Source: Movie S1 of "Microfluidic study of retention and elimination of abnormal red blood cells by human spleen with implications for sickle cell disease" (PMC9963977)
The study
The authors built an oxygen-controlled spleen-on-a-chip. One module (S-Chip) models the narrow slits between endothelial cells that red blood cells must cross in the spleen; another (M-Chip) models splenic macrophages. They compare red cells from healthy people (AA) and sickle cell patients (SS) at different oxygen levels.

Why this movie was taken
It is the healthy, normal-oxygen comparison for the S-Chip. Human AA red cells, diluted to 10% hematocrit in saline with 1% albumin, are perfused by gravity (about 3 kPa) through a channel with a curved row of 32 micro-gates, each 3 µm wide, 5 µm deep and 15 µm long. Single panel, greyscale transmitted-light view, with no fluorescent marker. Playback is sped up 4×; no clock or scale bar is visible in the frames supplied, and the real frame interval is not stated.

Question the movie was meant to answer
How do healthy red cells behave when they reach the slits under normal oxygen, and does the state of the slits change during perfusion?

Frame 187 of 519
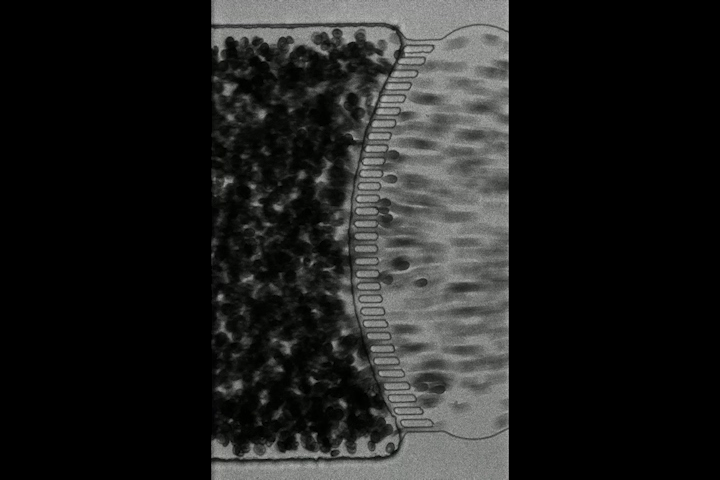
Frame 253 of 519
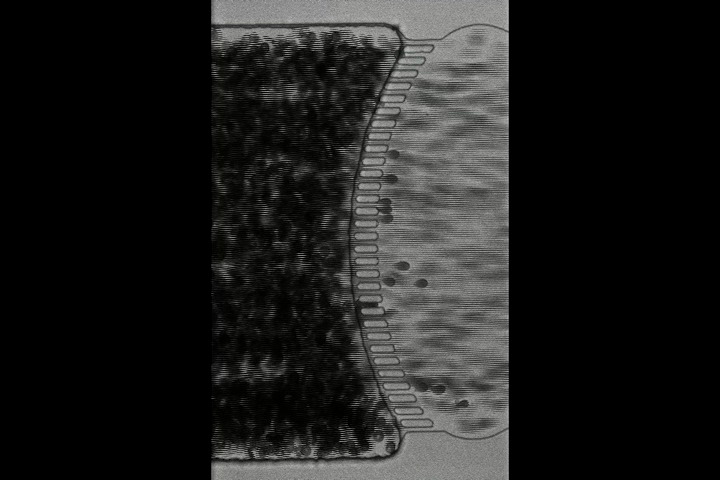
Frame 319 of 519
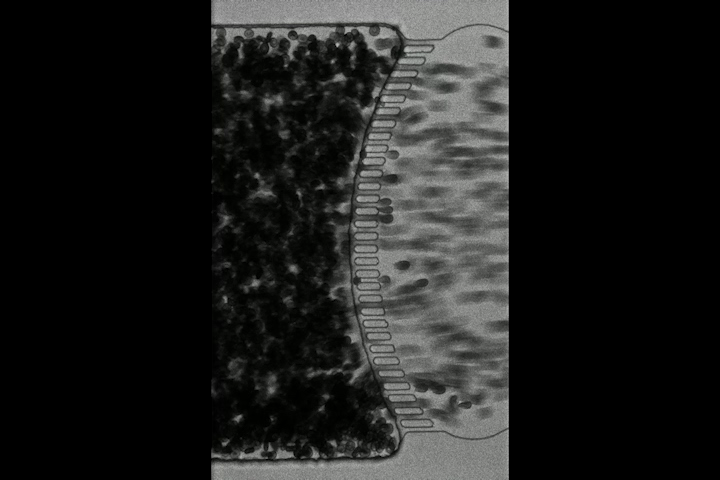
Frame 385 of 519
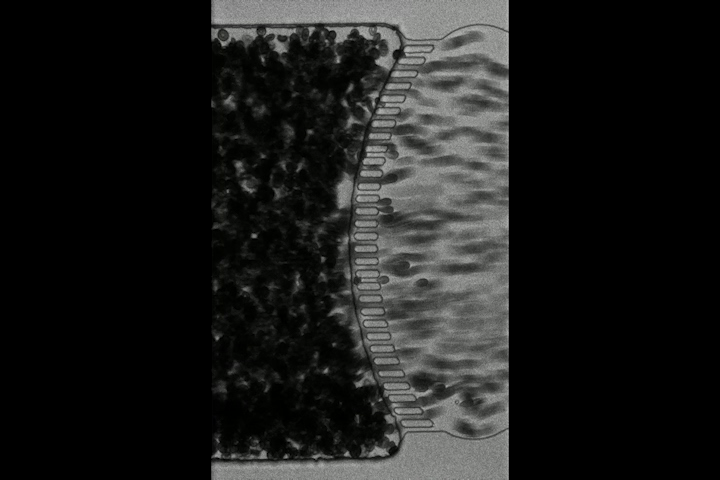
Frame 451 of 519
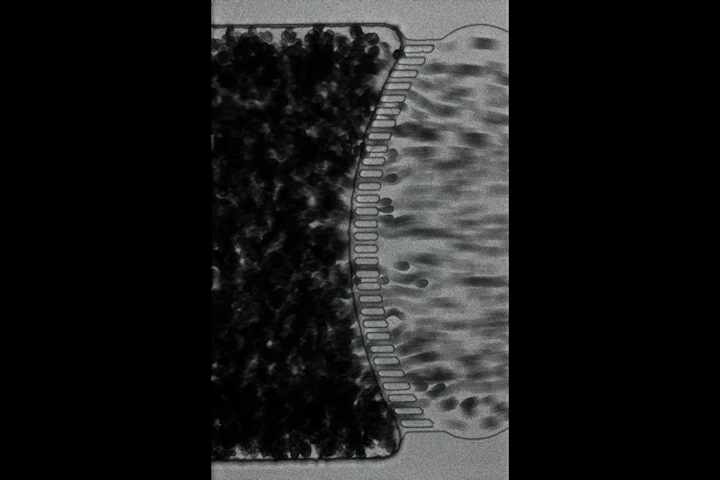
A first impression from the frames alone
Held cells recoil upstream when their own slit is capped, acting as in situ flow-force sensors. Seen (earlier notes): when a body capped the entrance near frames 266 and 309, the cell held at the exit of that slit drew back by about 2.5 µm and nearly 1 µm. Most of the larger recoil took some 25 frames, followed by a slow residual. A jammed cell should not move backward when flow stops. Inference: an elastic or viscoelastic attachment (membrane tether or stretched adhesive contact) was balancing drag and relaxed when drag fell. The slow tail may report membrane viscosity or cytoskeletal relaxation. This gives a force-release test on a healthy cell without any probe.

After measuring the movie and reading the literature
Held red cells spring back when flow stops
In 4 of 5 tracked cases, a red cell stuck just beyond a narrow slit moved 1 to 4 µm back toward it when another cell plugged that slit, as if on a stretched leash that the flow had been pulling tight.

Most red cells pushed through the slits stream away, but a few stop just beyond the exit and stay. Does such a cell pull back when its own slit is closed by another cell? In 4 of 5 cells tracked, yes. What could not be tested comes first: driving pressure was not stepped, force was not measured, and no thread joining the cell to the wall was resolved. The elastic attachment is inferred from movement.

In the healthy-cell movie the evidence is one clear cell and one doubtful one. The cell below the centre first appeared in the slit at about frame 44, crept out and hung beyond the exit with a pointed upstream end. A body capped its entrance at frame 266. A few frames later it moved back: its front edge went from about 394-395 px to 388.4 px and its rear edge from 383.5 to 376.9 px, about 3-4 µm. Both edges moved together, so this was not just rounding. Pillar drift was tiny, and held cells with open slits made no comparable move. The uppermost cell shortened about 0.5 µm at the front with no retreat at the rear; lost blur from passing cells may explain it.

In the sickle-cell movie at normal oxygen, 3 of 3 held cells drew back about 1-2 µm when their slits were plugged at frames 162-168. Two held neighbours did not draw back at that moment, which argues against a shared flow change. A fourth cell, plugged slightly later, drew back but then returned, and is left equivocal. One cell gave a natural reversal: back when plugged, forward about 2.5 px when the plug left at about frame 285, back again when replugged at about 304. That is one cycle with four clean open frames. The hypoxia and reoxygenation movies gave no clean test.

In the healthy movie a plug two slits below left at about frame 269. It had shifted the cell by 1.4 px at most, while the recoil carried it 5 px beyond its earlier position, so it is not the main cause.

A stretched elastic link is the best reading. Reading membrane viscosity from the slow tail goes too far, since the fitted times are unstable. The source paper's figures and supplement plots for this experiment count open and blocked slits, and the passages found do not mention recoil. Flow-drawn tethers on stuck red cells are old knowledge, reviewed in PMC8228733. What is left as new is the setting and the natural unloading by plugging.

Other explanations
1. Whole-field drift (about 2%). S1 pillars move 0.1-0.2 px. S2 x drift was under 0.2 px across the capping events, though it grew to over 1 px later and was subtracted.

2. Replacement by another cell (about 3%). T is continuous in kymograph and frames; S2c keeps its area across the first cap (214 and about 224 px).

3. Blur from passing cells lengthening an open-slit cell (cannot explain T; about 50% for A; may inflate the S2c reversal). T's rear edge moves 6 px in a bright slit. For S2c merged frames were excluded, leaving only 4 clean open frames in 291-300.

4. Shared change in neighbouring flow (about 6% as main cause). In S1 a plug two slits below ejected at about frame 269, near T's onset; its arrival had shifted T by at most 1.4 px, yet T ended 5 px upstream of its earlier position. In S2 neighbours d and e moved the other way or not at all when a, b and c retracted.

5. Back-flow pushing an untethered cell into the slit mouth (about 7%). Not tested by measurement; neighbouring cells kept streaming downstream.

6. Shape rounding alone (about 5% for T, larger for A). Both T edges move upstream.

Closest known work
Nearest opened: PMC8228733 (passages), a review of red-cell tethering in flow and spleen. It reports that red cells stuck to glass in shear flow form evaginations and tethers that lengthen above about 0.15 Pa (Hochmuth 1973) and cites Hochmuth 1982 on erythrocyte membrane flowing 'from cell body to elastic tether'. Same: stuck red cell, flow pulling, extensible tether. New here: position at the exit of spleen-like slits, and unloading by the next cell plugging the slit, with one reload. The original Hochmuth papers were not opened; that they include recovery at lowered flow is from memory.

PMC8585870 (opened, passages): slit chips for pitting; nothing on exit-held recoil in the passages returned.

Not opened, abstracts only: PMC10032539, extensible membrane tubes hold Trypanosoma cruzi under flow; PMC4928115, breaking a neutrophil tether makes the cell jump forward, so the tether bears load; PMC8303182, reversible red-cell shape change at obstacles.

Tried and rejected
- Blob centroids in S1 failed when passing cells merged with the held cell; replaced by per-frame half-level edges with a contrast filter.
- Reversal when A's cap shifted at frames 440-450: overlaid by cells from the slit below, unreadable.
- Two-time-constant fit: not robust.
- S3 and S4 whole-flow stop and restart: the S3 script printed its plot then failed, and S4 tracking never ran; one S4 cell changed shape and shifted a few px, confounded by unsickling.
- Raw S2 edges were confounded by vertical camera movement; repeated with drift correction. S2b is unreliable after about frame 196, when neighbours merge with it.
- Second release in S2 cell a: not readable, the late bins jump to other cells.
- Seconds are not given because the frame interval is not stated.

